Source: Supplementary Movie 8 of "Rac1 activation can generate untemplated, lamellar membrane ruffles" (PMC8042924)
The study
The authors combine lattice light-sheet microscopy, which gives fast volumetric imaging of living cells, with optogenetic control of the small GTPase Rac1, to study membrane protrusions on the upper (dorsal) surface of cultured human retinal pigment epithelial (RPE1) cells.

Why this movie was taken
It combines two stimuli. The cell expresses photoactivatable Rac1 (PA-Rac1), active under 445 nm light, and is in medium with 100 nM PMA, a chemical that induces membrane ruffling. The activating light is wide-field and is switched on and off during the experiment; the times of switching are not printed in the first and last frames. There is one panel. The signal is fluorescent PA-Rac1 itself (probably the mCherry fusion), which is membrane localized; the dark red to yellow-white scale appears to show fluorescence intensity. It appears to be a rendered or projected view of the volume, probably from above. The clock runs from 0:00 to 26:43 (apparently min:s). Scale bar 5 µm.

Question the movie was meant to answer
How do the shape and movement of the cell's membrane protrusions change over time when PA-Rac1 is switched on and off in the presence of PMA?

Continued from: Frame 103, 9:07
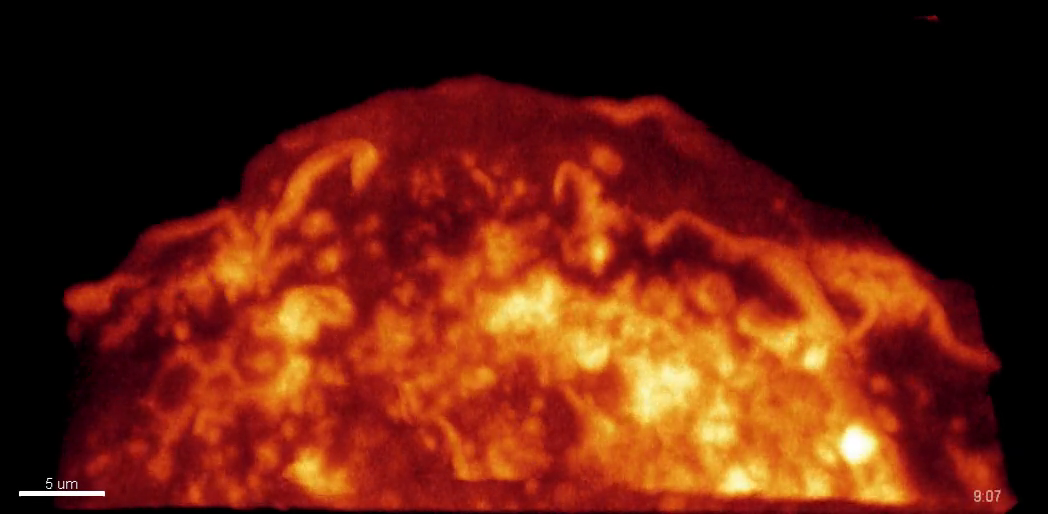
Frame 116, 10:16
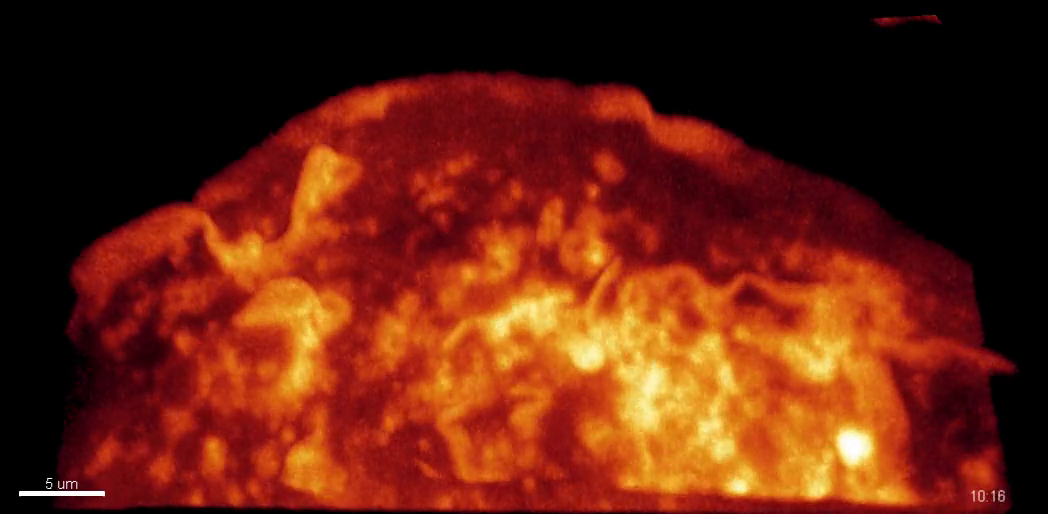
The cell keeps spreading flat at its margin while its older ruffles travel inward, and the flanks now catch up with the front. One flank changes fastest: between 9:18 and 9:39 its ragged edge becomes a smooth lobe about 2 µm farther out, and by 10:16 a broad thickened band lines it. The lobe and the frontal lamella now nearly meet, with little notch between them. On the opposite flank the thin sheet also advances by up to 2 µm, while the long ruffle behind it retreats about 3 µm and joins the dorsal folds by 9:55. Arp2/3-driven assembly at the edge with retrograde flow probably continues. The front itself advances less than 1 µm; two stretches thicken from 9:28, probably as its edge lifts.

The hooked fragment straightens into a club-shaped sheet, and a dorsal mass opens into a dome by 10:06, so that mass was probably a reversible fold. The light returns only at about 9:55, so most of this spreading happens in the dark. The thick band along the flank lobe, which is strongest by 10:16, could be the first response to the light.

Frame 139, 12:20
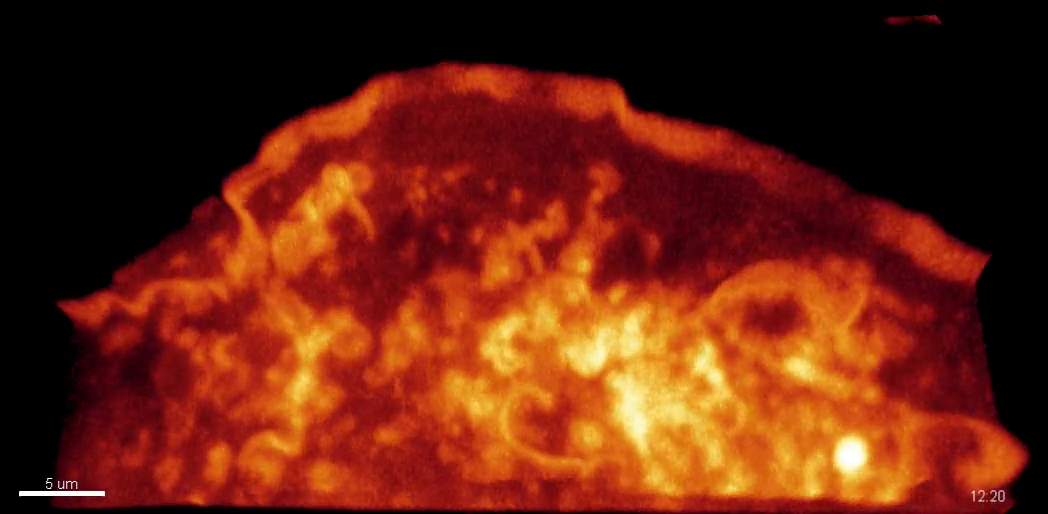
The cell is shifting from flat spreading to curling its edge while the light is on, and one flank repeats its fold-and-renew cycle. There, the thick-edged lobe retreats about 2 to 3 µm by 10:59, then drifts inward more slowly as a thin, wavy ridge. A faint lamella lies outside it by 11:37 and broadens to about 1 to 2 µm by 12:20. Actin disassembly and retrograde flow probably draw the old edge in while Arp2/3 builds the new sheet, although retreat of the fold could also expose membrane already there.

The leading margin advances less than 1 µm, yet its rim thickens from the frontal side nearest that flank within about 40 s of the light coming on and appears at the opposite shoulder by 11:58. Over this period the share of margin with a bright, curled edge climbs from about 0.2 to over 0.6, as it also rose in the previous light period. This repeat makes active Rac1 a probable cause of the curling, with local conditions deciding where it starts.

On the opposite flank, a spike bends into a loop by 11:37 and partly fills in, while the long dorsal ruffle arches around a widening opening. Both resemble cups; neither visibly seals. The frontal club-shaped sheet fragments.

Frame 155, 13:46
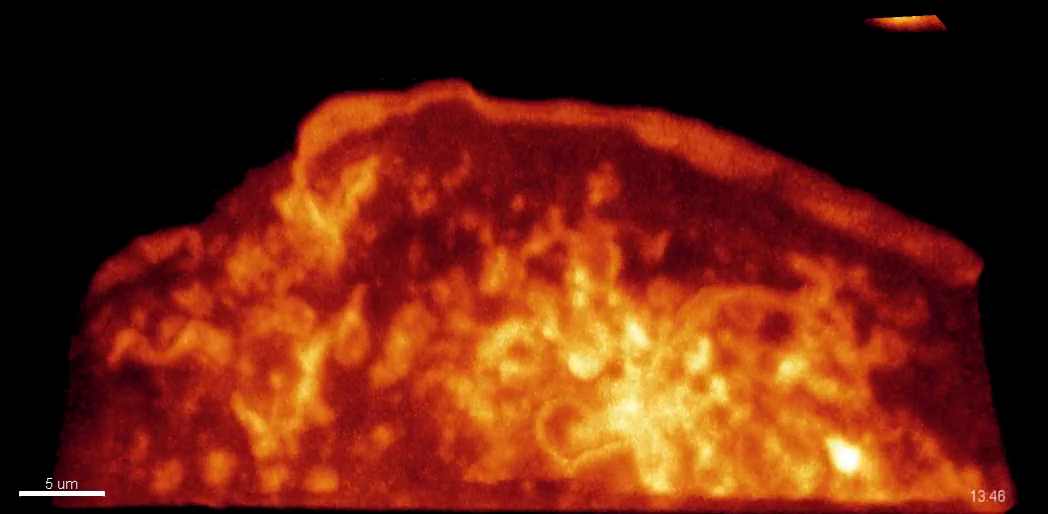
The cell finishes curling its leading edge into a ruffle and then draws it inward, while the flank that renewed itself earlier starts another cycle. The patchy front rim joins into an almost continuous band by 12:47, then retreats by up to about 2 µm and narrows along the middle by 13:46. At the shoulder nearest that flank, the fold moves back 3 to 4 µm and leaves a faint sheet outside it. Past the shoulder, the new lamella advances by up to 2 µm and has its own curled rim by 13:19, as the old wavy ridge drifts inward behind it. The light stays on throughout, so the rim slides inward while Rac1 is still being activated; retrograde flow acting on a ruffle that is continuously supplied with branched actin would fit this, with fresh Arp2/3-driven assembly at the renewing flank.

The opposite flank's loop sinks by 13:46, with no new vesicle apparent. The arched dorsal ruffle's opening narrows, and a curved central ridge closes into a ring by 13:03, then tightens. Both are candidate cups, but sealing is not visible.

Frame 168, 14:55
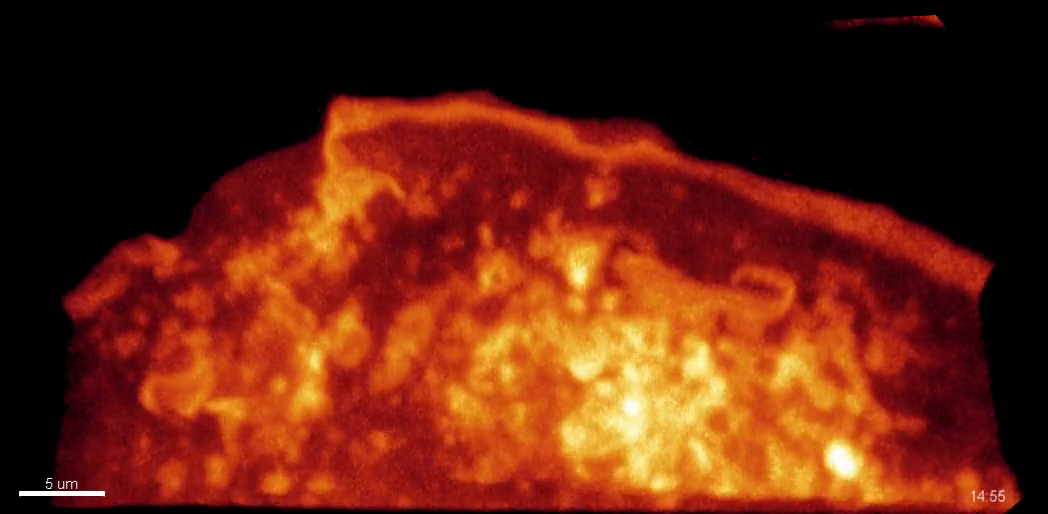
The cell is carrying its curled leading rim inward while thin membrane spreads beyond it in patches, as its fold-and-renew cycle passes along the front. The middle of the rim narrows and retreats by up to about 2 µm. From 14:18 a faint lobe appears outside it, but it stays short of the 13:46 edge, so membrane left behind by the moving fold is as plausible as new Arp2/3-driven growth. The renewing flank does gain ground: its notch fills with a smooth lamella advancing about 1 µm, and the adjoining shoulder fold moves inward. The inward travel begins while the light is on and continues after it goes off at about 14:30, so switch-off did not start it. The rim still lines most of the margin at 14:55.

That flank's wavy ridge curls by 14:34 into a cup-like loop. The arched dorsal ruffle straightens, its end hooks back around a slit, and a small fold joins its broadening side by 14:45. The central ring loses its opening by about 14:34 without a distinct vesicle, so collapse is likelier than proven cup closure.

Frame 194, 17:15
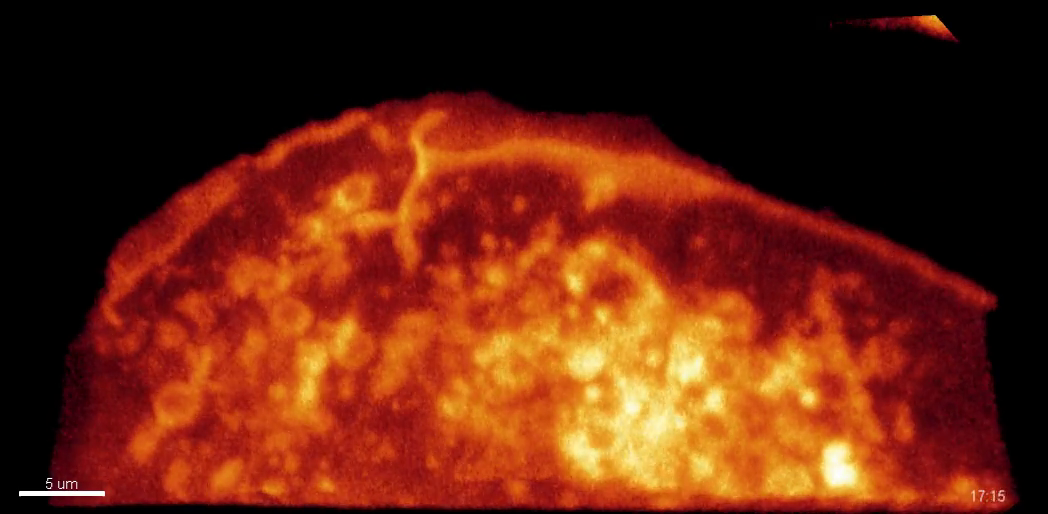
In the dark, the cell is now carrying old folds inward while its edge stays put or renews. The front's outer edge barely moves, yet the curled ruffle behind it slides back about 2 µm, leaving a broad faint lamella. Retrograde flow balanced by edge assembly, or passive exposure of existing membrane, would explain this. The shoulder fold pinches into a forked ridge by 15:43 and drifts roughly 5 µm along the front. On the renewing flank, the lamella fills its notch by about 2 µm and curls a long rim, while its lower end withdraws. That rim forms more than a minute after the light goes off, so curling can still start locally without photoactivation, with PMA present. The opposite rim pulls back about 2 µm, narrowing most after 16:53.

The slit-ended dorsal hook rounds into a ring by 15:43, then fills and merges with the mass by 16:26; neighbouring membrane arches around a new opening. The flank loop becomes a small ring that persists from 15:43 to 17:15, making it a stronger macropinosome candidate, although sealing remains unproven. In macrophages, cups made by PA-Rac1 close only once the light is switched off, and many still collapse [PMC8203412], so the dark period would favour closure here too.

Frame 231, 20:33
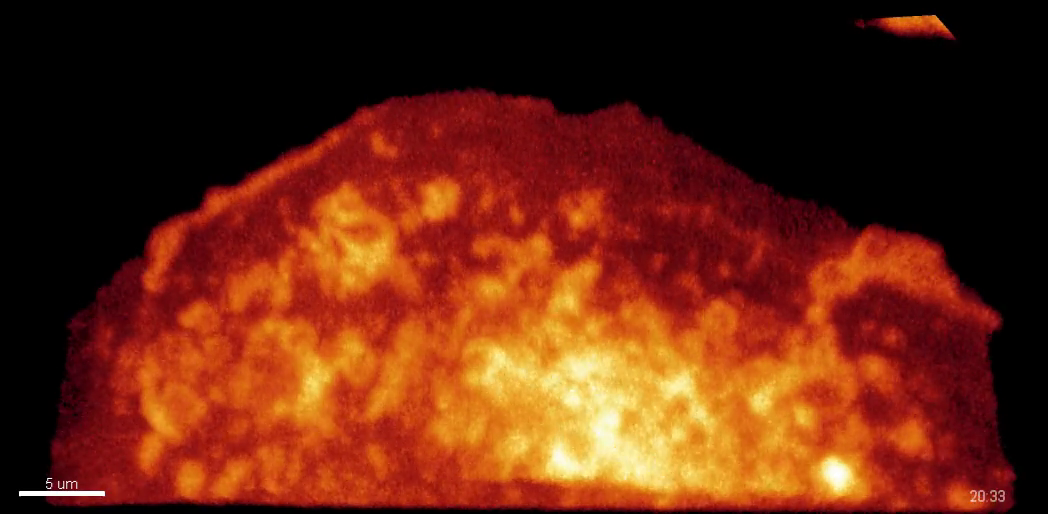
The cell dismantles its long frontal ruffle in the dark, leaving a broad, flat lamella, then raises a new sheet on one flank. The ruffle splits beside the forked ridge by 17:47, and both new ends draw apart; the longer one recoils roughly 9 µm along the margin by 18:19, about 0.3 µm/s, then moves more slowly. Ends pulling away from a break suggest that the ruffle was under tension along its length, with loss of actin support after Rac1 switch-off probably weakening it first. At the remaining end, the ruffle hooks and meets a dorsal fold by 19:29; between 20:01 and 20:33 its outer edge advances about 2 µm as a wide lobe, probably through renewed Arp2/3 assembly, though tilting could contribute. The light has been off for over five minutes, so this late flank burst needs no photoactivation.

The renewing flank draws its lower fold inward, exposing faint membrane. The forked ridge compacts, and by 20:33 its remnants and a small ring beside it form a coiled mass, so that ring was probably a fold. The ring on the renewing flank, first seen at 15:43, stays visible to about 20:17, which keeps it a macropinosome candidate. The arched dorsal opening disappears without a distinct vesicle.

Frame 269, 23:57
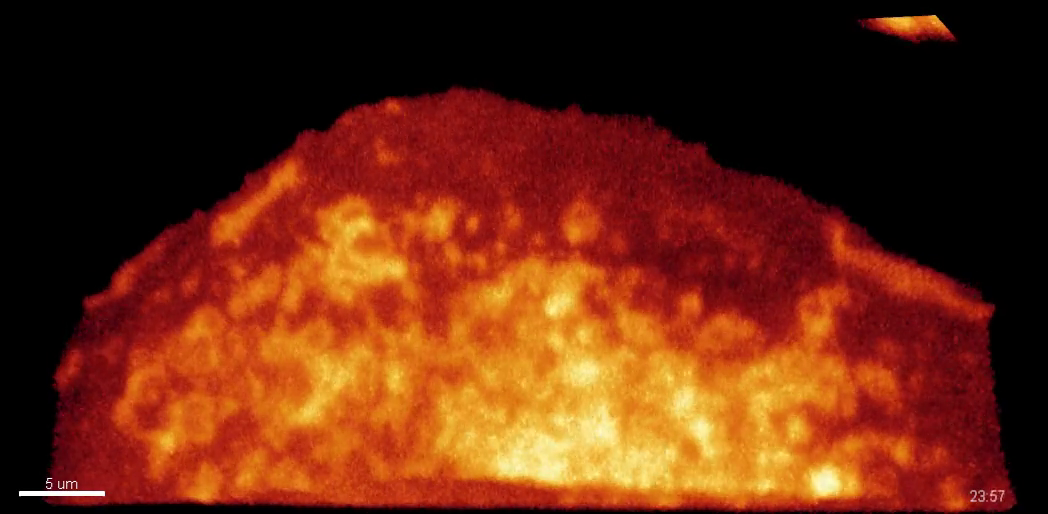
The cell is shrinking its last large marginal ruffles while keeping a broad, smooth lamella. The new flank lobe begins sinking by 21:05 and narrows by 23:57 to an almost straight ridge, its outer edge roughly 1 to 1.5 µm back at the middle. The dorsal fold it had joined separates around 22:15, so the two were probably folds meeting rather than one stable sheet. Loss of actin support with inward flow would explain the collapse, though tipping is possible. Beside the lobe, the lamella gains over 0.5 µm.

On the renewing flank, the long rim loses its frontal end by 21:43, and the remnant thickens and drifts inward. Thin membrane stays outside it, and a new rim curls farther down the flank by 23:25, so the fold-and-renew cycle continues.

On the dorsal surface, the coiled mass briefly extends a finger-like ridge at 21:43. A fold behind the front rounds into a persistent 2 µm body, perhaps a macropinosome or a compact fold. The light has been off since about 14:30, so the quieter margin fits PA-Rac1 staying closed. The edge now moves at about 0.4 µm/min, against about 2 µm/min at the start, and the local renewal that remains is independent of light.

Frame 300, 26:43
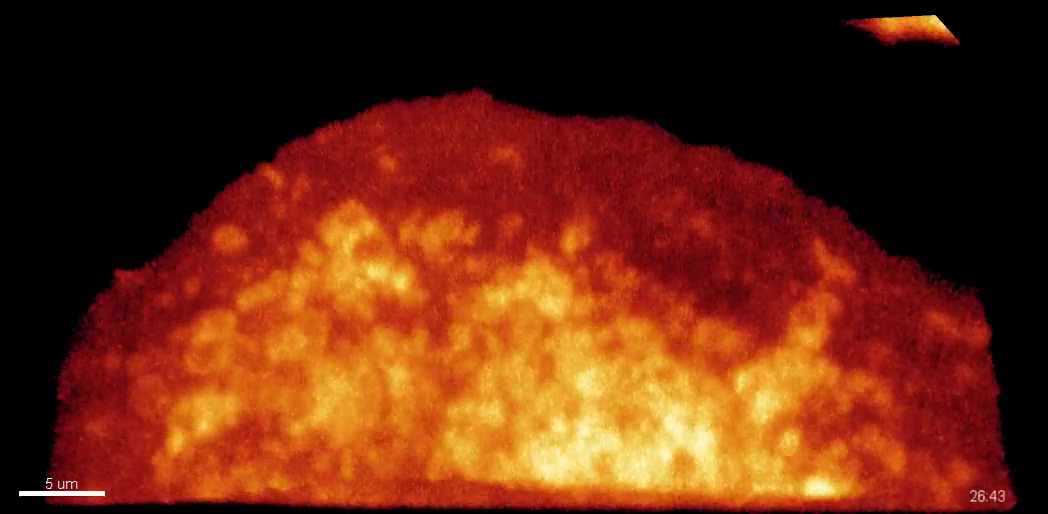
The cell dismantles its last large marginal ruffles and ends with a broad, flat lamella that holds its outline, most of the edge moving less than 1 µm. On one flank, the long ridge thins and separates from the edge by 25:22, then breaks in two by 25:49. The frontal piece bends into a hook, touches a dorsal fold at 26:16 and shrinks to a short fork by 26:43, as expected if actin support fails piecemeal while inward flow or tension drags the remnant. The renewing flank's ridge also breaks by 24:50, leaving fragments and a round body of about 2 µm, probably a fold remnant, though a vesicle is possible.

A dorsal loop sharpens at 24:23, then collapses by 25:22 without an obvious vesicle. The earlier 2 µm body loses its round outline, weakening its macropinosome reading.

Edge curling is now almost gone after about 12 min in the dark, although the medium still contains PMA. PMA is therefore not sustaining the ruffled rim by itself at this stage, and loss of PA-Rac1 activity is a probable cause. A waning PMA response or light damage could add to it, because the edge had been slowing even during the last light period.

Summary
This RPE1 cell probably builds its protrusions with branched actin: active Rac1 engages WAVE and Arp2/3, as known from other work, while PMA can promote ruffling through protein kinase C. PA-Rac1 marks the membrane here, not Rac1 activity. The study's Movie 10 shows the same cell with its light status printed; matched fold by fold, the light is on from 0:00 to about 1:50, 5:20 to 6:40 and 9:55 to 14:30, each within roughly 15 s, and off otherwise. From 0:00 to about 6:00 the cell ruffles in short, local bursts, the strongest, on both flanks, at 4:23 to 4:55 in the dark. During the second light period the margin smooths and by 6:58 has curled into a continuous rim. In the dark that follows, the rim breaks, old ruffles travel inward and a flat lamella spreads beyond them (7:09 to 9:55). In the third light period the edge curls again into a long rim (12:47) that slides inward. After the last switch-off the long ruffle splits and recoils (17:47 to 18:19), and despite a flank burst at 20:01 to 20:33 the margin quietens. By 26:43 the cell has a broad, flat, fairly stable lamella and few sharp dorsal folds. Dorsal ridges curl into cups and loops throughout, mostly losing their openings without a distinct vesicle.

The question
With the light times from Movie 10, the movie answers much of this. Curling of the edge follows the light: the share of margin with a bright rim rises from about 0.3 to 0.6 in the first light period, 0.3 to 0.6 in the second and 0.2 to over 0.6 in the third. It falls in each dark period, to about 0.3, 0.1 and finally almost zero, with a lag of tens of seconds to minutes. Protrusion itself does not need the light: the bursts at 3:18 to 3:29, 4:23 to 4:49 and 20:01, and most of the spreading from 7:25 to 10:16, happen in the dark, so PMA or the cell's own activity probably drives them. Edge speed falls steadily, from about 2 to 0.3 µm/min, through light and dark alike, so a waning PMA response or light damage may be superimposed. This is one cell, without a PMA-only control, so the link to Rac1 is probable rather than proven.

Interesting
1. Ruffles move inward while the outer edge holds or advances, both with light on (13:46) and off (8:19, 17:15). Edge assembly may balance retrograde flow, although a retreating fold could simply expose existing membrane. The pattern is clear, the mechanism moderately likely. Actin speckle imaging, with and without Arp2/3 inhibition, would test it.

2. Most cup-like rings lose their openings without a visible vesicle, in light (6:21) and dark (25:22). In macrophages, PA-Rac1 cups stall while the light stays on, and after switch-off only some close while most collapse into tubules [PMC8203412]. The longest-lived ring here, from 15:43 to about 20:17, also appears after switch-off. I am moderately sure most collapse, but small vesicles could be hidden in the bright centre. Fluid-phase dextran uptake with a PI(3,4,5)P3 probe would show which seal.

3. Folding and spreading come apart. The flat lamella spreads mostly in the dark (7:25 to 9:55), and after 14:30 the margin loses its ruffles but its mean extent shrinks by only about 0.5 µm. Sustained Rac1 activity may be needed to lift and curl the edge more than to extend it, or membrane tension and adhesion may set the spread area. The separation is clear, its cause a guess. Repeating the same light pulses with a Rac1 biosensor and tension probe, with and without PMA, and with an imaging-only control, would help.

